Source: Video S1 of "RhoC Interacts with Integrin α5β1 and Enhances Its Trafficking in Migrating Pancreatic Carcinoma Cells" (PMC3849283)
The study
The authors alter RhoC levels in human pancreatic ductal adenocarcinoma cell lines, by expressing full-length, C-terminally tagged or truncated RhoC or by shRNA knockdown, and test cell adhesion, spreading, migration, invasion and integrin trafficking.

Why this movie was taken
It shows the untransfected parental line, Capan1, which was chosen for its relatively low endogenous RhoC. Companion movies show RhoC-transfected and empty-vector cells. Cells were plated on a fibronectin-coated surface and kept at 37°C in a humidified chamber on an Axiovert 200M microscope. Single panel, greyscale transmitted light, with no fluorescent marker. The caption says the first two hours after plating were imaged, one image every 15 minutes, played at 1 frame per second; the file has 33 frames, which does not fit both figures, so the true interval is unsure. No clock or scale bar is visible in the frames supplied.

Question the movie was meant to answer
How do parental Capan1 cells behave, in shape, attachment and position, in the early period after plating on fibronectin?

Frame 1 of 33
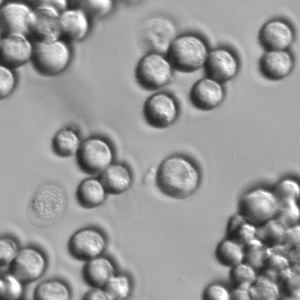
These are Capan1 cells, a pancreatic ductal adenocarcinoma line, freshly detached and settled on fibronectin, and they have barely begun to engage it. Nearly all are still smooth spheres with steep edges, the shape cortical actomyosin tension gives a cell that has few anchored contacts with its substrate. None of these round cells shows a clear lamella or protrusion.

In adherent cells generally, α5β1 integrin binds fibronectin, clusters and links to actin through talin and other adaptors. Rac- and Cdc42-driven actin polymerization then pushes the margin outward, while Rho GTPases, including RhoC, tune contractility and adhesion turnover. This parental line has relatively little RhoC, so it sets the baseline for how fast untransfected cells attach, flatten and move.

The cells sit in pairs, short chains and two large piles. That probably reflects incomplete dissociation or re-adhesion through cadherins, as expected for epithelial cells, though touching alone does not prove junctions. Cells high in a pile cannot reach the fibronectin directly.

Two pale, granular cells scatter little light and so are thin or have lost their contents. One has a faint smooth rim around its granular centre. They could be early spreaders, but swollen, membrane-compromised dead cells seem more likely; whether they extend or stay inert should help decide.

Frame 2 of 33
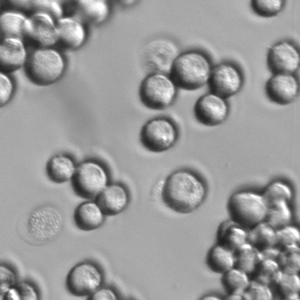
The Capan1 cells have not yet secured themselves to the fibronectin. They remain smooth, steep-sided spheres with no lamella, yet they have changed position. A stage shift may contribute, but it would move everything equally. Here the pile at the lower right moves little downward while the cell pair at the lower left moves far, and the lone cell below the central chain pulls away from its neighbours. Crawling is unlikely without protrusions, so the probable cause is fluid drift acting on cells whose α5β1 bonds, if formed, are still too few or weak to resist it.

The chains and the four-cell group largely keep their internal arrangement as they move, so cell-cell attachment currently holds better than attachment to the substrate. That fits cadherin adhesion or incomplete dissociation, without distinguishing them.

Both pale cells move along with nearby groups without extending. That weakens the early-spreader reading and slightly favours loosely held dead cells.

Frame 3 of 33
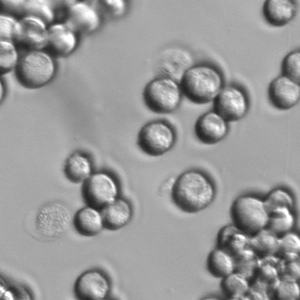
The Capan1 cells still roll and turn as loosely tethered groups on the fibronectin. In the four-cell group at lower left, the top cell swings right as the lower-right cell drops, turning the whole group clockwise. The central chain and the right-hand pair turn the same way, while the large piles barely rotate and the upper-left pile shifts in the opposite direction to most small groups. Stage movement alone cannot explain this. Shared turning without visible protrusions makes fluid shear more likely than active rotation, which cannot be excluded.

Touching cells largely keep their partners through the turn, strengthening the earlier inference that cell-cell contacts outlast those with the substrate. Any α5β1-fibronectin bonds are probably too sparse or transient to stop the pivoting. The cells remain steep-sided, with no lamella.

The granular pale cell moves toward the left group without extending, so it too appears unanchored, making early spreading less likely.

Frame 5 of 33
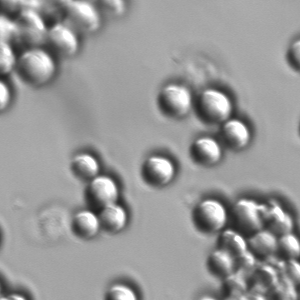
The Capan1 cells are still being carried over the fibronectin rather than spreading on it, and the movement is now uneven. The central chain turns further clockwise with its four cells still together, and the single cell beneath it travels with it. The large isolated cell drifts up against the lower-right pile, where cadherin contact could begin, though touching does not show it has. Both large piles stay nearly still.

The four-cell group at left has almost stopped. Early α5β1 anchoring could explain that, but the pale cell beside it, which shows no sign of spreading, also barely moves, so slower local flow is at least as likely.

The faint granular tag on the large cell moves with it, so it is probably attached membrane or debris. It forms no broadening lamella, but a small protrusion cannot be excluded. Focus has shifted, so the smoother, smaller-looking cells are not evidence of contraction.

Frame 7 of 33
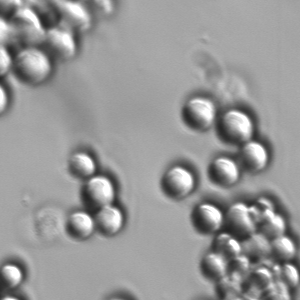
The Capan1 cells now fall into held and mobile populations. The four-cell group at left, its pale companion and both large piles share much the same small leftward shift, probably stage movement, while the central chain and the lone cell beside it travel right and downward. A round cell enters at lower left and moves briskly down past the stationary group. This weakens my earlier suggestion that slow local flow explains that group's stillness, so early α5β1-fibronectin attachment is now more likely, though nonspecific sticking would look similar.

The held cells remain steep-sided, so attachment probably precedes spreading here. The pale cell also holds its place, reopening the possibility that it is a thin spread cell, but its rim does not clearly extend.

The central chain bends as it travels, its first pair turning more than the rest, suggesting flexible cell-cell links. The pale material above follows and separates into two parts, more like loose membrane than an advancing lamella.

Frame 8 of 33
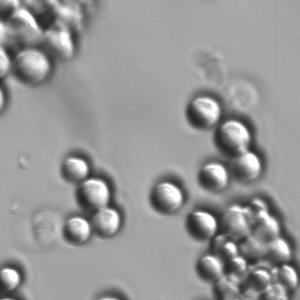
The Capan1 chain is still turning as a loosely held unit instead of spreading on the fibronectin. Its first cell swings right while its other end sweeps left and down, and neighbour spacing barely changes except between the two middle cells. These move closer and a narrow bridge now shows at their contact. A strengthening cadherin contact could do this, but so could a small bleb or cells overlapping at different heights.

The lone cell below travels farther than the chain and parts from its rotation, so no firm link joined them. The large cell slips along the edge of the lower-right pile, so it remains mobile.

The left group again moves mostly with its pale companion and that pile, pivoting only slightly, which still fits early attachment. The recently arrived lower-left cell has slowed sharply, however, so slackening local flow cannot be dismissed.

One pale fragment above the chain now shows a round rim, more like a ghost cell than loose membrane alone. None of the round cells has a clear lamella.

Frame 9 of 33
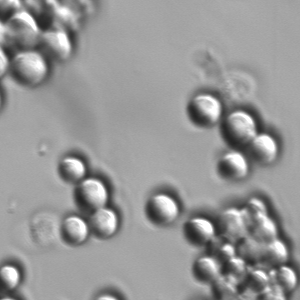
The Capan1 chain has reversed its turn, so it is still not fixed to the fibronectin. Its three lower cells now sweep right and upward, while the first cell stays near the pivot. The lone cell to the left moves down at the same time. Such opposed motion suggests a swirling local current rather than crawling, and none of the cells shows a lamella.

The chain bends most between its two middle cells, whose spacing hardly changes: their contact holds yet pivots, as a small or immature adhesion would. The narrow bridge is gone, leaving a granular patch on the larger cell at the contact, so a bleb or overlap now seems likelier than a strengthening cadherin junction.

The left group, its pale neighbour and the lower-right pile shift together only slightly, again favouring attachment without spreading. The large cell still slips along that pile, so it is not firmly captured. The ghost-like cell drifts upward with a granular strand, consistent with loose membrane.

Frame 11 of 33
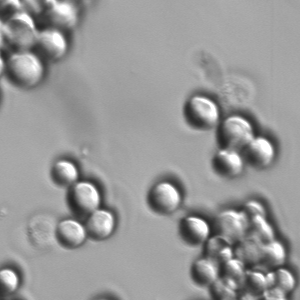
The Capan1 chain at right is now largely held in place, so more of the population may be gaining a grip on the fibronectin. Its first three cells, the left group's lower pair and the lower-right pile all make nearly the same small leftward shift as a fine scratch on the dish, so that shift is stage movement and these cells are almost still on their surface. α5β1 attachment would fit, but so would a lull in local flow. The current has not stopped everywhere: the lone cell below moves up against the common shift, still rolling or drifting with no lamella. It keeps its distance from the large cell beside the pile, with faint granular material in the gap, so the two could be loosely tethered, though the spacing alone does not show it.

The chain's fourth cell swings up toward the second, curling the chain into a tighter cluster. A flexible contact or widening cadherin adhesion could do this, as could a nudge from flow. The left group's upper pair pivots slightly over its lower pair, so its grip is probably uneven.

Several left-group cells look slightly broader and show more surface texture. That could be the start of flattening, but a focus change could produce it, and no margin extends.

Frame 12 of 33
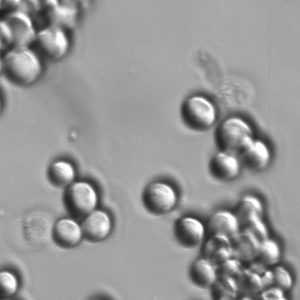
The Capan1 cells are held more firmly in place but still not spreading on the fibronectin. The left group keeps its spacing and mostly shares a small leftward shift with the chain at right, probably stage movement. A tiny particle above the left group travels much farther, so the medium is probably still moving. That weakens a local lull as the explanation and favours early α5β1 or nonspecific attachment, though the particle may lie at a different height.

The lower-right pile is reorganizing: its upper-left cell and right flank shift farther left than the cell at its lower-left edge. Loose cadherin contacts could allow this, as could settling or residual flow. The lone and large cells keep their spacing and move only slightly more than the held groups. In the chain, the lower pair sags slightly and a small knob shows at one contact, either a bleb or a junctional bridge.

The left pale cell's rim looks clearer, which could be a thin lamella or a ghost cell in sharper focus. The round cells show no lamella.

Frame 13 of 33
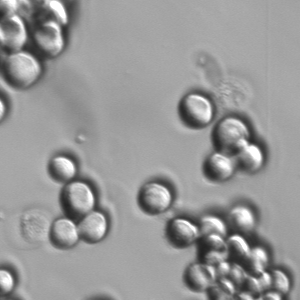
The lower-right Capan1 pile is rearranging while most cells outside it stay rounded and hold their places on the fibronectin. The top cell drops and separates from its elongated neighbour, the right flank sinks inward, and the pile's outermost right cell barely moves beyond the common leftward shift. This uneven movement lowers the pile, as if it were settling. Gravity acting on loose contacts could do this, as could cadherin- and actomyosin-driven compaction; a slight focus change may exaggerate the clearer cell outlines.

The large cell moves with the pile and now has a small shoulder facing it. That could be a new adhesive contact or a bleb, but it is not a lamella on the substrate.

In the chain, the first two cells and the pale material follow the common shift while the lower pair swings further left, so anchorage remains uneven. The knob persists there, making a transient bleb less likely. The left group's top cell pivots over its steadier partners, again a flexible contact. No round cell has begun clear spreading.

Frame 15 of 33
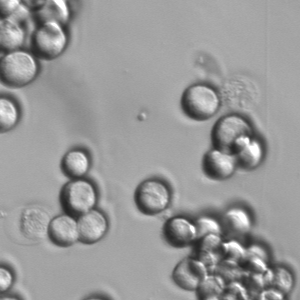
The Capan1 cells at the base of the lower-right pile are moving outward, so the pile is probably settling over a wider footprint. Its lower-left cell shifts left well beyond its neighbours while the outer right cell edges right. Loose contacts yielding under gravity would do this, as would basal cells gripping fibronectin and pulling outward. Either weakens my earlier compaction idea, because the base widens instead of drawing in. That lower-left cell now shows a thinner, clearer outline, but focus is changing and no lamella extends.

Elsewhere, anchorage remains uneven. The lower three cells of the left group hold while its top cell swings rightward over them. The tiny particle nearby travels far in the same direction, so flow probably drives the swing. In the chain, the first cell pivots upward while the other three stay. The knob persists and looks more distinct, favouring a stable bleb or fragment.

Many round cells appear broader and more textured, probably from focus. The left pale cell's rim does not advance, which still argues against active spreading.

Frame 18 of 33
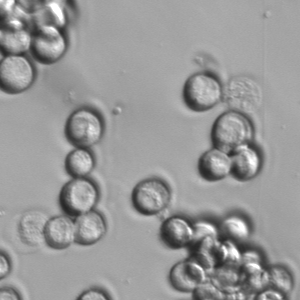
The Capan1 group at left gains a fifth member because suspended cells are still being carried in and caught by cells already held. A large round cell, almost certainly the one previously cut off at the left border, crosses more than one cell diameter in a single frame and stops against the group's small top cell. It then swings rightward by about half its diameter, still touching. A tiny particle near the top also travels steadily rightward, so flow delivered it rather than crawling. Early cadherin adhesion could hold it, as could nonspecific stickiness or its own grip on fibronectin.

In the chain at right, the first cell moves up beside the pale material, opening a gap from the second. The third cell drops until it lies level with the fourth, which barely moves. Those contacts still pivot, and the second cell keeps its place. The knob is tucked between cells and less distinct, so its persistence no longer favours a stable bleb.

Established cells remain round with no lamella, so attachment still precedes spreading.

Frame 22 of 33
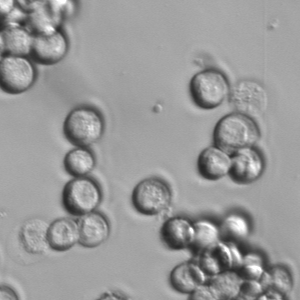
The Capan1 cells are mostly holding their positions, and the first small departures from roundness appear in the right-hand group. Its first cell becomes more angular as it edges toward the pale material, and the second develops a wider smooth crescent on its outer flank. Early actin-driven protrusion after integrin engagement could do this, but a broad bleb or overlap is as likely, since no thin margin extends over the fibronectin.

The left group, including its new fifth cell, keeps its arrangement while a tiny nearby particle drifts well to the right, so attachment withstands flow that still moves debris. The left pale cell's smooth rim stands no farther from its granular body than before. It has moved from beside the body to partly beneath it, as if the cell were turning. A spreading lamella should advance, so a membrane blister on a dying cell remains more probable.

A cell at the lower border turns from smooth to ragged in the last two frames, probably by blebbing. In the lower-right pile, the elongated cell gives way to distinct rounded outlines early, then rearrangement slows. Settling of loosely adherent cells would explain that, with focus contributing.

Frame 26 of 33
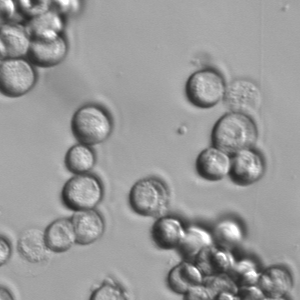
The Capan1 cells keep their hold on the fibronectin, but none is spreading. The angular first cell of the right group rounds up again, so my earlier hint of protrusion there was probably passing deformation or a turn of the cell.

The isolated cell, the lone one that once drifted beside the chain, does change: its granular interior becomes sharply set off from a widening clear crescent on one flank. A broad bleb, with membrane lifting from the actin cortex, would explain this better than a lamella because the outer contour stays round; cell rotation or focus could contribute. The large cell, now at the pile's upper-left corner, closes on it slightly, and the granular tag that arrived on the large cell now lies against both, so the tag may be sticking to a second cell. The pile's other upper cells sink over a nearly stationary base, as in continued settling.

In the left group, the top cell pivots right and the pale cell slides downward past its neighbour, so the pale cell is poorly anchored and a spreading lamella is less likely. The cell at the lower border stays ragged and by the last frame carries discrete round bumps, most likely blebs. The tiny particle moves forward, back and forward again, so local flow fluctuates.

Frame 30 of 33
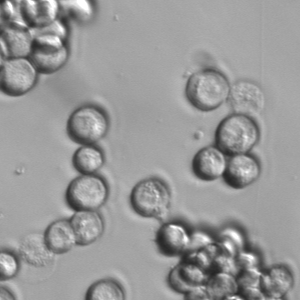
The Capan1 cells still rearrange through their contacts without clear spreading on fibronectin. The large cell at the pile's corner, which had closed on the isolated cell, now draws away downward while the isolated cell stays put, and the granular tag tapers into a short strand between them. A membrane tether or small cell-cell adhesion under tension would do this, so the tag is probably more than loose debris. The large cell also shows a tiny spike on its free side, possibly a filopodium.

The isolated cell's clear crescent fades as granules occupy that side, as expected if a bleb refills or the cell turns. The ragged cell below becomes smooth within two frames, so its blebs retracted or rotated from view.

The right group's first cell turns paler: the dark shading along its free edge weakens by about a third, while its neighbour's does not, so focus is a poor explanation. It is either thinning as it begins to flatten or losing contents, and its outline stays round. The pile's upper cells sink, most abruptly at the end, continuing its settling. The left group's lower pair holds while its middle cells shift right.

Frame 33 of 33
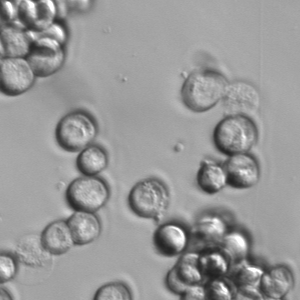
By the end, these Capan1 cells remain largely rounded on fibronectin, so holding position has not led to general spreading. The right group's first cell keeps fading: its edge shading is down to about half its earlier depth while its outline has widened by only about a tenth on its free side. Its neighbour stays steep-sided, so focus cannot explain this. Early flattening is possible, but so is swelling with loss of contents, because the cell stays round, shows no clear lamella and comes to resemble the pale cell it touches.

That group's lower-left cell changes abruptly in the last frame, becoming smaller and knobbly as it shifts downward. Cortical contraction with blebbing would explain this. Early apoptosis is one cause, but the cell at the lower border was ragged and then became smooth again, so blebbing here need not mean death; rotation could contribute.

In the lower-right pile, an upper cell now rises and swings outward under a blurred rim while another sinks, so my steady-settling account was too simple: loose contacts still let cells roll. The large cell's spike disappears, weakening the filopodium idea, while the tag stays with the isolated cell, although it first arrived on the large one. The left group's top cell also swings left over its steadier lower partners, so its anchorage remains uneven.

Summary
In adherent cells generally, α5β1 integrin binds fibronectin and links to actin. The resulting anchorage supports protrusion, while Rho GTPases tune contractility and adhesion turnover. Here the Capan1 cells largely stopped at the holding stage. Thirty-three frames over two hours would mean about 3.75 minutes per frame; the stated 15-minute interval would mean about eight hours in total.

A fine scratch on the dish drifts slowly with the stage and shows, for sideways movement, which cells are really still. The upper-left pile hardly moved sideways against it from the start. The left group's lower pair stopped by about frame 5 (15 minutes on the two-hour reading) and the right-hand chain's leading cells and the lone cell by about frame 9 (30 minutes). Until then these small groups drifted and turned, probably in fluid currents, keeping most of their partners. A small particle beside the held cells still travelled, suggesting attachment, specific or not. At frame 16 (about 56 minutes) the left group caught a passing fifth cell. From then to frame 33, cells pivoted at their contacts, the lower-right pile rearranged, and almost all stayed rounded. One cell in the right group faded and broadened slightly from about frame 28, without a clear lamella.

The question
During this early period, parental Capan1 cells stay mostly spherical, cling to one another and shift from drifting to loosely held, with little spreading and no convincing migration. The movie answers clearly for shape: frames 1, 7, 12, 18 and 33 all show rounded cells without clear lamellae. It answers only partly for attachment. Holding from frames 5–9 onward suggests anchorage, but does not identify α5β1 or fibronectin as its basis. For position, early displacement looks passive. The uncertain interval blocks rates.

The companion movies, also 33 frames each, give context. In the RhoC-transfected field several cells flatten from about frame 12 and take angular, pointed outlines, whereas the empty-vector field stays almost entirely round, with one broad pale cell. That fits a link between RhoC and spreading, but one field per line cannot establish it.

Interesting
1. Groups outlast early drift, and the fifth cell caught at frame 16 stays to frame 33. A granular tag that arrived on the large cell also ends up stuck to the isolated cell. Cell-cell adhesion may help retain cells before spreading. I am fairly sure of the persistence, but not of cadherin's role; test it with E-cadherin-blocking antibody or calcium removal under controlled flow, allowing for calcium's effects on integrins.

2. The left pale cell's smooth rim keeps a similar width but moves from beside the granular body to beneath it, so the cell turns rather than spreads. It is probably dying and membrane-swollen; cell volume increase and blebbing are described features of necrotic death [PMC3513597]. The right group's first cell, whose edge shading halves by frame 33, may be joining it or may be starting to flatten. I am moderately sure of the first reading and unsure of the second. Propidium iodide, annexin V and an F-actin label would separate these. Counting such cells also matters for adhesion scores.

3. The right group's lower-left cell becomes small and knobbly at frame 33, but a cell at the lower border was ragged in frames 21–26 and smooth by frame 28. Blebs occur in spreading as well as apoptotic cells [PMC6391022], so reversible contractile blebbing is as plausible as death. Confidence is low, since the change appears in one final frame. Longer imaging with a caspase-3/7 reporter, with and without a ROCK inhibitor, would distinguish them.

